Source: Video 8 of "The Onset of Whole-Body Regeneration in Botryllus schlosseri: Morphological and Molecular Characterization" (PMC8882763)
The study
Botryllus schlosseri is a colonial tunicate. Its zooids sit in a shared soft matrix, the tunic, and are linked by a network of blood vessels ending in blind tips called ampullae. The authors remove all zooids and buds by microsurgery, leaving tunic and vessels, and study how regeneration begins.

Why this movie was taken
To follow a living operated colony over time, so that sites of interest could be traced back and then fixed for microscopy. It is a digitally magnified area of a whole-colony time-lapse taken with a camera and macro lens; no fluorescent marker is described for the filming. Single panel. Photographs were taken every 5 min at 18 °C, starting at about the time of surgery; the exact end time is not printed in the frames supplied. No scale bar is visible. A white circle visible in the last frame was added to mark an area of interest.

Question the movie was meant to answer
What changes can be seen in the tunic and vasculature of this area after surgery, where and when?

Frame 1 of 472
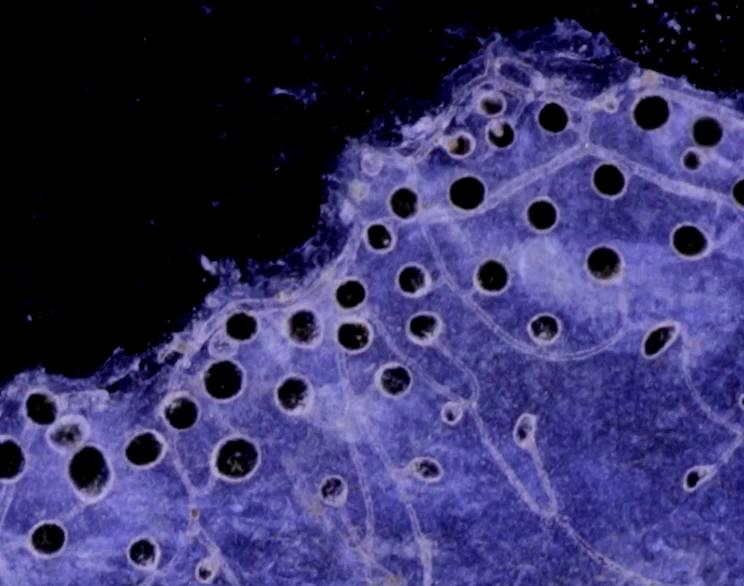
This is a piece of a Botryllus colony reduced to two components: the tunic, a cellulose-rich matrix with scattered cells, and the blood vessels embedded in it. The vessels are tubes of a single-layered epithelium continuous with the epidermis, visible here as paired pale walls that branch, join and run toward rounded blind ends, the ampullae. Most ampullae have a thin pale wall around a dark interior, probably packed with pigmented blood cells, though a lumen clear enough to show the dark background could look similar. A few are paler and speckled, so their contents are not uniform.

In an intact colony, zooid hearts drive blood through this shared network in alternating directions, and ampullar contractions assist. Surgery removes those hearts along with the feeding bodies and buds. The experiment asks how the remaining vessels, blood cells and tunic reorganise, and where a new body might begin.

At about the time of surgery, no zooid or bud is recognisable in this area. The tunic border is frayed, consistent with cutting, although part of it could be the natural colony margin. Behind it the vessels look continuous and most ampullae rounded, so the network still has its architecture. A single frame cannot show whether blood is moving.

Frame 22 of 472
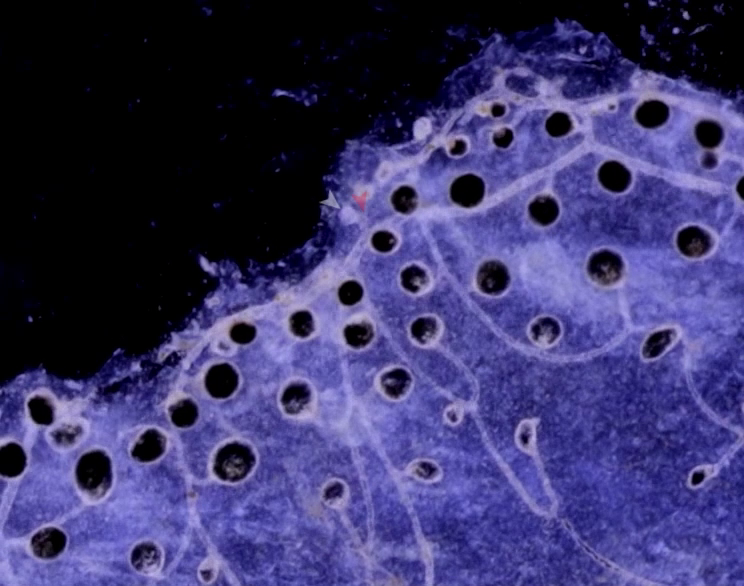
Over about 105 minutes, the cut side of the network contracts while the vessels behind it stay connected. The small ampullae crowded along the margin shrink and one flattens, whereas most of those deeper in the tunic keep their size. The marginal vessel and its branches, first seen as paired walls, become paler and more solid, and a faint connecting vessel deeper in becomes clear. Probably the shrinking ampullae push blood into these tubes, filling their lumens with pale cells. Contraction of the vessel epithelium, bringing the walls together, would look similar, and focus may contribute.

Several deeper ampullae turn from uniformly dark to speckled, suggesting that blood cells are being redistributed inside them. One small ampulla shifts beside its larger neighbour, so vessel tips are already moving. A rounded pale body also emerges at the margin. It could be a swollen vessel end or extruded material, and nothing identifies it as a bud. The authors' added white arrowhead marks a smaller pale body against the outer side of the marginal vessel. It was already there at the start as an irregular patch and is now rounding up, so it is either operated tissue left at the cut or part of the vessel wall.

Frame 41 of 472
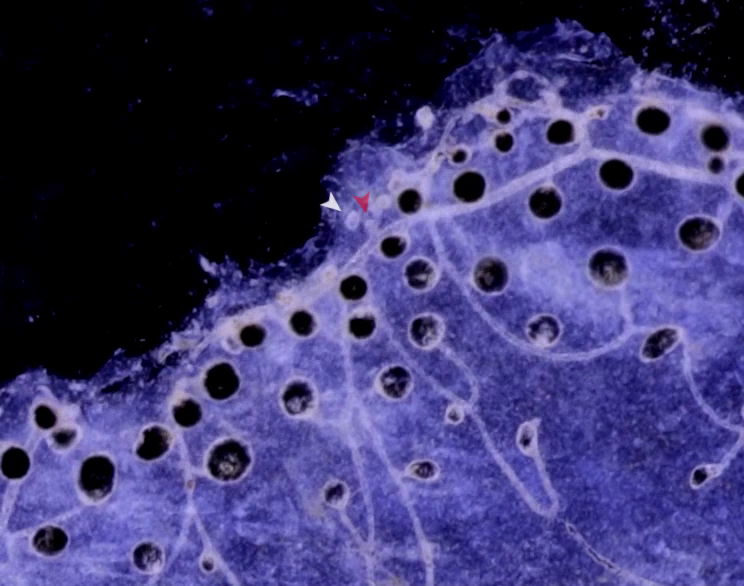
The vessels are drawing back from the injured edge while the tunic around them stays in place. Over these 95 minutes the frayed tunic border barely moves, but the marginal vessel and its ampullae shift inward. The smallest ampullae keep shrinking and one is almost collapsed, whereas those deeper in keep their size. Contracting vessel epithelium is the likely cause, emptying the ampullae as it retracts. The gradual pace and the intact main trunk argue against sudden rupture.

At the white arrowhead, the small pale body separates from the vessel margin as the vessel withdraws, and becomes a smooth oval in the tunic with the first hint of a paler rim. It may be a fragment of operated zooid or bud tissue rounding up and closing its edges, which could be a source of regeneration, but a pinched-off vessel tip or clumped blood cells could look the same. A second rounded body nearby slides inward with the vessel, so it is probably attached to it. The larger pale body at the margin moves slightly outward as the vessel retreats, so it is probably detached, favouring extruded material over a swollen vessel end.

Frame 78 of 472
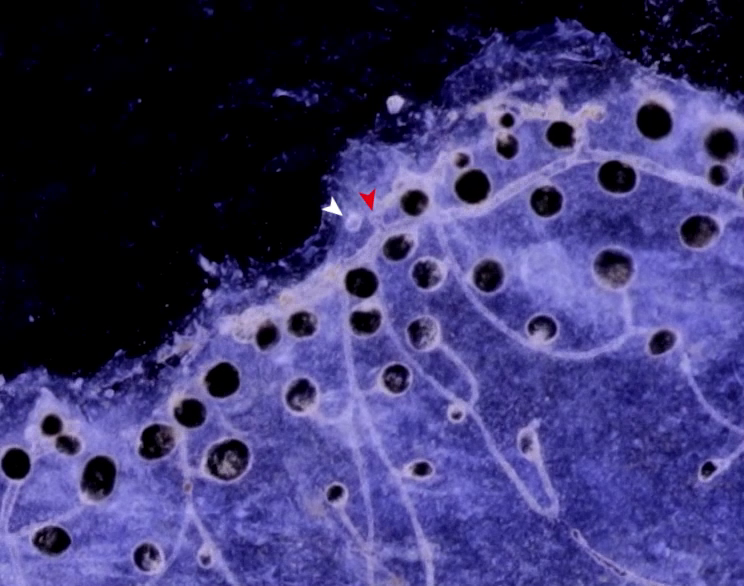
The vessels continue to draw inward, and one small body left behind in the tunic now looks hollow. Over about three hours, the body at the white arrowhead changes from an oval with a faint margin to a round rim around a darker centre. The rim is already clear within the first hour and then persists, while the body shifts inward by only a fraction of its width. Probably its cells are rounding into a closed epithelial vesicle, as a zooid or bud fragment might, but a sealed-off vessel tip would look similar, and it does not grow. Its neighbour at the red arrowhead instead ends up beside a short projection of the retreating vessel and may be connected to it.

The outermost vessel loop collapses into granular clumps, probably regressing epithelium and stranded blood cells. Deeper in, the main trunk regains paired walls and several ampullae near it widen, so the earlier narrowing and pallor were partly reversible, with blood redistributing through a surviving lumen. The larger marginal body drifts beyond the tunic edge, supporting extruded material.

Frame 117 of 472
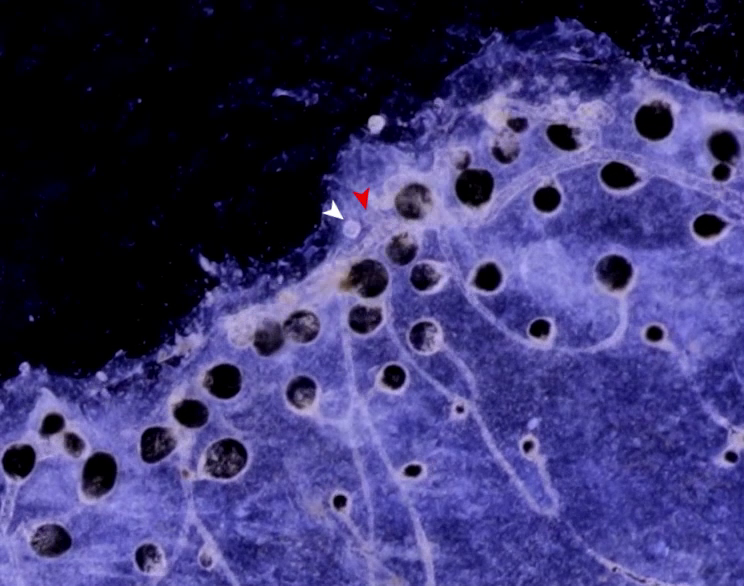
The vascular network now swells along the injured edge while ampullae deeper in the tunic shrink, probably because blood is shifting toward the margin. Over about three hours, the marginal trunk widens between paired walls, and several neighbouring ampullae enlarge and turn from dark to mottled, as if more fluid were spreading their pigmented cells apart. Many deeper ampullae become smaller and uniformly dark, consistent with contraction squeezing out fluid and packing the cells left behind. Relaxation of the marginal epithelium could contribute.

The network is also being rewired: one deep ampulla loses its visible link to the curved vessel, which now runs smoothly to another ampulla. A collapsed branch could look the same as a severed one. Outlined tubes reappear among the outermost clumps, so my earlier reading of that loop as simply regressing was too strong.

The hollow body at the white arrowhead keeps its size but moves inward by about half its width while the tunic edge beside it stays still. In other Botryllus colonies, leftover bud tissue migrated through the tunic to rejoin the peripheral vessel (PMC8675491), and this movement would fit, but a retracting strand could also drag it. Its neighbour becomes hard to separate from the widened vessel.

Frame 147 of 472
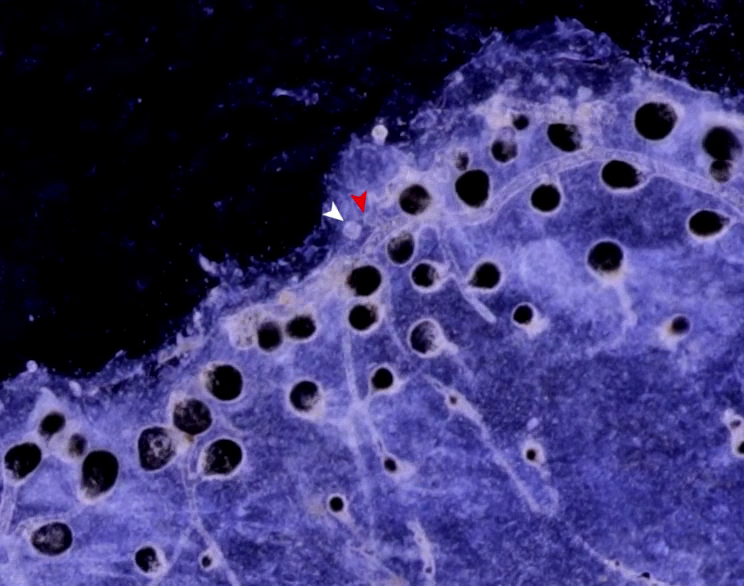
Deep branches of the vascular network now break apart and withdraw, while the marginal trunk stays wide and continuous. Over about two and a half hours, the curved vessel thins and parts at its deepest bend. One arm retracts toward the trunk and ends in a smooth, blunt tip, so its epithelium has probably closed over the break; the ampulla nearest that tip stays joined to it by a tapered neck. The other arm shortens raggedly beneath its ampulla. A second long branch also parts: a small ampulla slides over to its marginal-side piece, and the deeper piece recoils. The opening gaps suggest contracting epithelium under tension, perhaps with cell loss: drug-induced regression of *Botryllus* vessels involves extrusion and apoptosis of some vascular cells (PMC8060491).

The curved vessel's link to an ampulla, which I called rewiring, was therefore a step toward break-up. Several marginal ampullae darken and shrink slightly, so their earlier swelling was partly reversible, probably because fluid leaves and pigmented cells pack together again.

The body at the white arrowhead persists without clear growth and nearly stops moving; its neighbour remains indistinct from the vessel.

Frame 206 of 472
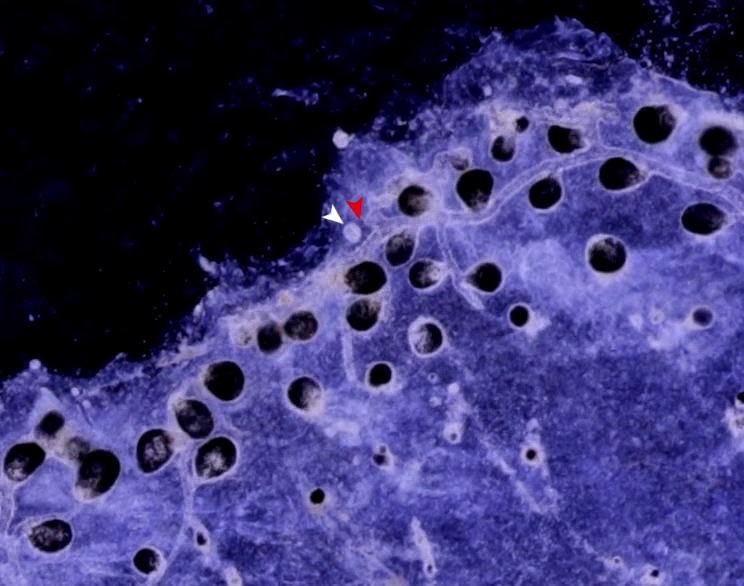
The deep vascular network is now breaking into isolated pieces, while the marginal trunk and its short-stalked ampullae survive as a continuous unit. Over about five hours, a long branch parts early and its marginal piece shortens to a blunt stump, and the branch beside it also draws back. Two larger deep ampullae lose their stalks and round up behind complete rims, so their epithelium has probably sealed, trapping blood cells inside. Once untethered, the pale region in each travels nearly half a turn around the sac, in opposite directions in the two. Whole sacs rolling or trapped cells circulating would look alike, but the opposed directions argue against gravity or a shift of the tunic as the cause. Another branch first clumps, then leaves several small rounded bodies, probably resealed epithelial fragments or clusters of dying cells. Some small ampullae slide through the tunic, as if freed from tethering vessels.

Loss of the deep branches could concentrate the remaining blood and epithelium near the margin, though no flow can be seen here.

The body at the white arrowhead is paler and fuller inside, more oval, and only marginally larger. It may be filling with cells or fluid, but focus could contribute, and growth is not established. Its neighbour at the red arrowhead remains hard to separate from the vessel.

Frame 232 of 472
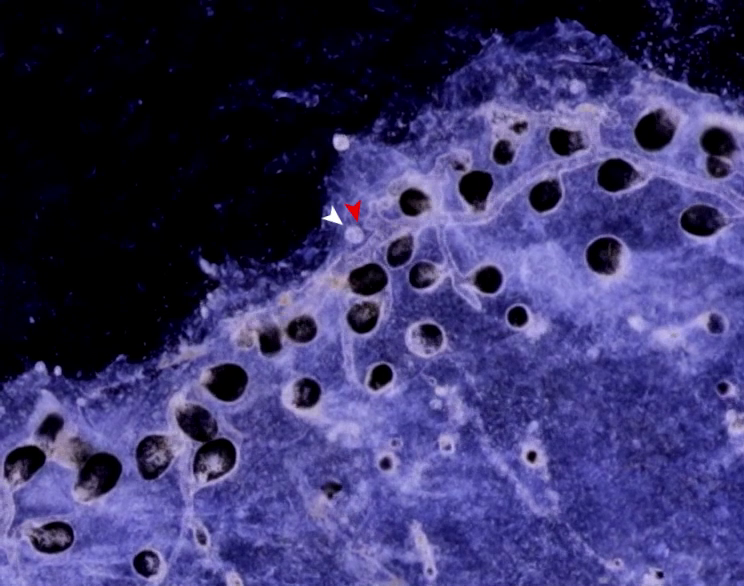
The vascular network is now sorting into a stable marginal trunk and detached deep fragments that move independently. Over about 130 minutes, the trunk and its short-stalked ampullae keep their layout. By contrast, the pale cap on one large isolated ampulla travels about a quarter turn around its rim, in the direction it was already turning. The pale region in a second sealed ampulla goes on turning the other way, by about an eighth of a turn. With their tethers gone, the sacs may be rolling in the tunic, perhaps driven by their own epithelium, although blood cells circulating inside a stationary sac could look the same.

A smaller deep ampulla drifts, then loses its smooth outline and shrinks to an irregular remnant. Its epithelium has probably collapsed or ruptured, so sealing does not guarantee survival. Nearby, two small rounded bodies that lay together move apart. The retracted branch ends in a blunt tip, but the ampulla beside it remains joined to it by a tapered neck, so that ampulla belongs to the surviving network.

The body at the white arrowhead keeps its size.

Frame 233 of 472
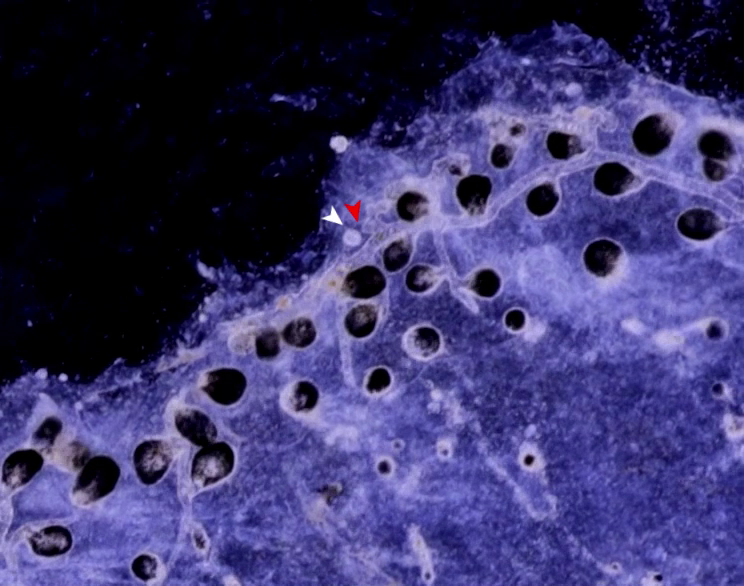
The vascular network does not visibly reorganise over these five minutes. The marginal trunk keeps its paired walls, the short-stalked ampullae stay attached, and the isolated ampullae and deep remnants keep their sizes and spacing. Tunic and vessels shift together by the same small amount, so the colony or camera moved as a whole and this is not vessel retraction.

This stability fits a break-up that proceeds over hours, through gradual epithelial contraction and remodelling. It does not mean the vessels are inactive: in intact colonies, ampullae pulse and blood reverses within minutes, and photographs five minutes apart could miss that. The pale cap on the large isolated ampulla sits slightly farther around its rim, but too little to add to the case for rolling. The body at the white arrowhead looks a little crisper, probably from focus, and has not grown. The ampulla beside the retracted branch keeps the neck that joins it to the vessel.

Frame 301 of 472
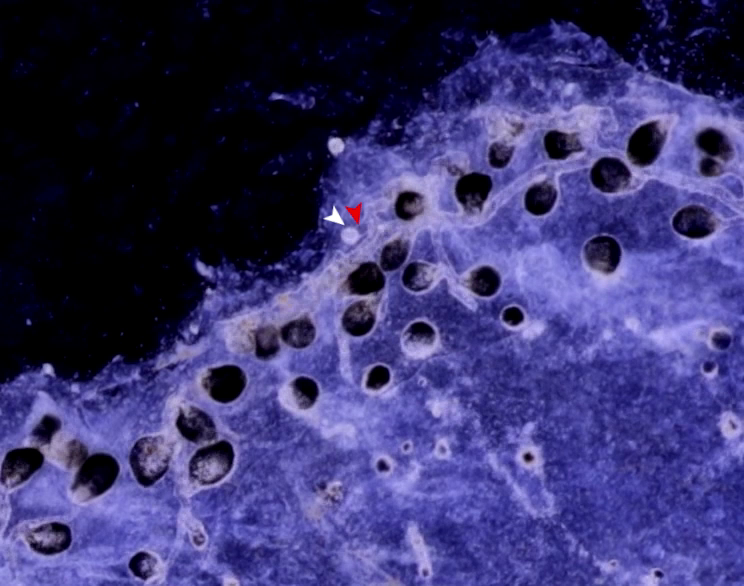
The surviving marginal trunk holds its layout over about two and a half hours of photographs, while ampullae around it change shape and the detached deep pieces continue to break down or rearrange. One large marginal ampulla changes from round to teardrop-shaped, tapering toward the tunic edge; tension from a vessel or stalk attached there probably stretches it, though its own epithelium could be contracting. Two small outermost ampullae lose their dark contents, suggesting that their pigmented cells leave or die.

Deeper in, pale clumps left by a broken branch shrink or disperse, consistent with clearance of debris. Nearby, a small rimmed body moves closer to an isolated ampulla, but they do not fuse. In the two sealed ampullae the pale regions keep turning in opposite directions, by about a third of a turn in the larger sac and about a tenth in the other. Such steady one-way motion fits active turning of the epithelium or its contents better than random resettling.

The body at the white arrowhead persists without growth. The second half of the interval repeats a single photograph, so its stillness says nothing about the tissue.

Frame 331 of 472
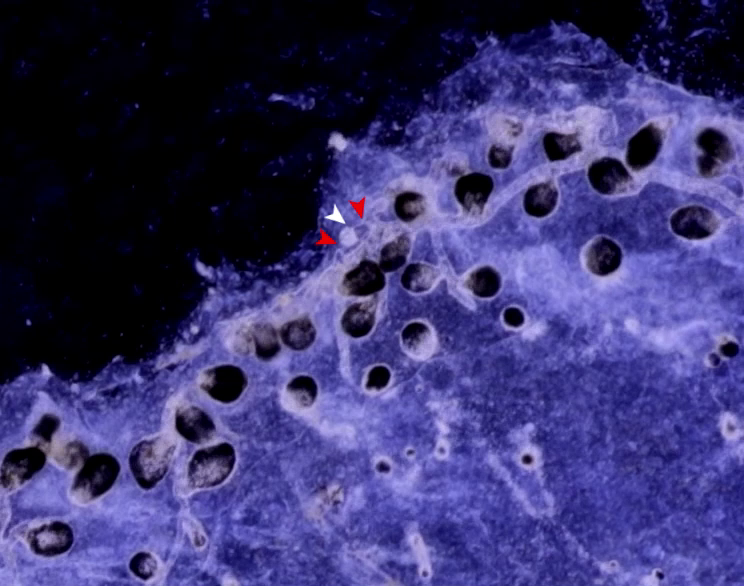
The surviving marginal network holds its form over about an hour and a half of photographs, while small bodies in the tunic keep changing. The body at the white arrowhead persists but loses its crisp, hollow rim and becomes slightly angular and filled-looking. Its epithelium may be folding, its cavity filling with cells, or the whole body beginning to degenerate; focus could contribute, and it has not grown. The authors add a red arrowhead on its other side, next to the vessel margin, where no distinct new structure can be resolved. The extruded body beyond the tunic edge becomes ragged, probably as its tissue disintegrates.

Deep in the tunic, an isolated ampulla and its small neighbour draw together until they appear to touch. The large isolated ampulla's pale cap moves on by about a sixth of a turn, still in the same direction, and the second sealed sac continues the opposite way. Near the trunk's far end, the dark contents of two adjoining ampullae partly meet, through fusion or overlap, though a pale partition still crosses part of the space between them. The first part of the interval repeats one photograph, so all of this change falls in the second part.

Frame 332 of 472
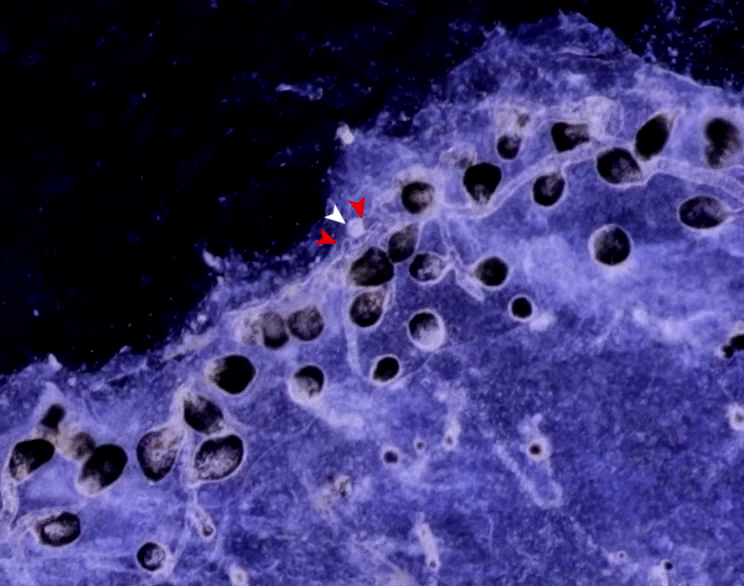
The vascular network does not visibly reorganise over these five minutes. The marginal trunk, its ampullae, the isolated sacs and the tunic edge all move together by the same amount, so the colony or camera shifted as a whole. The body at the white arrowhead moves with them while the added arrowheads stay fixed. Its changed position against those markers is therefore not migration through the tunic, and it remains small, pale and filled-looking, with no growth.

The trunk keeps its paired walls, the teardrop ampulla keeps its taper, and the dark contents of the two adjoining ampullae still look joined. Slight changes in mottling within several ampullae, and a marginally smaller one beneath the trunk, could reflect blood cells shifting or gentle epithelial contraction, but they are too small to separate from image variation. The lack of local displacement suggests that the remaining vessels are held in the tunic and that any remodelling continues slowly.

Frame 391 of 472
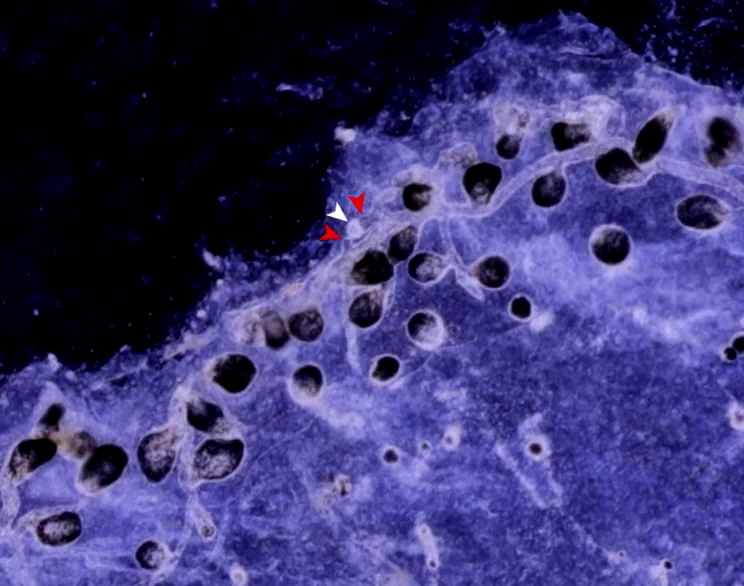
The surviving network keeps its layout over the 50 minutes photographed here: the marginal trunk, its short-stalked ampullae and the isolated sacs stay in place, with no new branch and no reopened link. Some ampullae still change modestly. Two small ones near the outer edge look slightly smaller, and one beneath the trunk's middle becomes darker with less pale content, probably as its epithelium contracts or its blood cells resettle. The two sealed sacs keep turning in their opposite directions, slightly in each.

The body at the white arrowhead becomes more angular, almost triangular, with a pale crescent at its base on the vessel side. It may be folding, degenerating or meeting neighbouring tissue, but focus could contribute. It shows no growth, so regeneration remains unproven.

Deep in the tunic, one pale remnant rounds up and its small neighbour shifts toward it, while the faint paired outline of a detached vessel remains. All of this change comes in the first part of the interval; the rest repeats one photograph and cannot show that the network is quiescent.

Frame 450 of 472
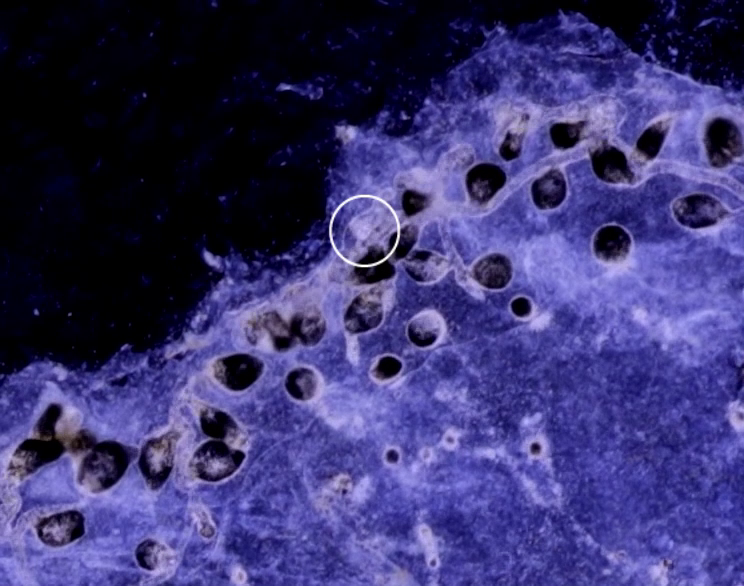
The site the authors were following reorganises: the small pale body loses its separate outline and becomes part of a broader, folded pale patch against the vessel margin. Over nearly five hours, it first stays compact with a faint halo, then spreads into irregular lobes and streaks, with most of the change in the first half. The body may be joining vessel epithelium or gathering blood cells, but collapse and dispersal of a degenerating vesicle would look similar. Joining would matter: in other Botryllus colonies, leftover bud tissue merged with the peripheral vessel before growing into a zooid (PMC8675491). The patch is larger, yet no closed vesicle or bud layers can be seen, so regeneration remains unproven; the added circle marks interest, not identity.

Beside it, one ampulla flattens into a lens and others along the trunk become narrower or more angular, probably as their epithelium contracts or attached vessels pull. Deeper in, the two sealed sacs keep turning in their opposite directions, by more than a third of a turn in the larger and more than a quarter in the other, so whatever drives them is still active. The faint paired vessel outline breaks into fragments, extending its resorption.

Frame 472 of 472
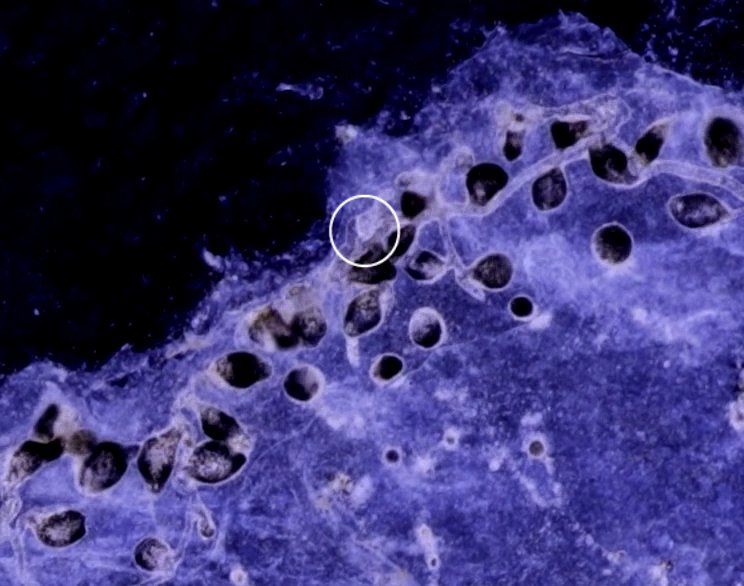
The followed site condenses again over these 110 minutes, gathering from a streaked patch into a compact, angular pale body, with a thin curved outline beside it toward the tunic edge. My earlier suggestion that the body might be collapsing and dispersing is therefore weaker. Probably cells are packing together or an epithelium is folding against the vessel, but a retracted vessel tip could look similar, and sharper focus may help. About 31 hours after surgery, neither a bud nor a layered vesicle can be identified here.

Close by, a pale, hazy part of the trunk resolves into paired walls and the rounded pale body above it shrinks, probably as blood cells clear from the lumen. The two sealed ampullae each turn by about another sixth of a turn, still in opposite directions, so they remain active many hours after losing their stalks. A tiny deep sac turns from dark to grey midway, suggesting that its pigmented cells are dispersing or dying. Otherwise the trunk and its ampullae persist, leaving a reduced but living-looking marginal network.

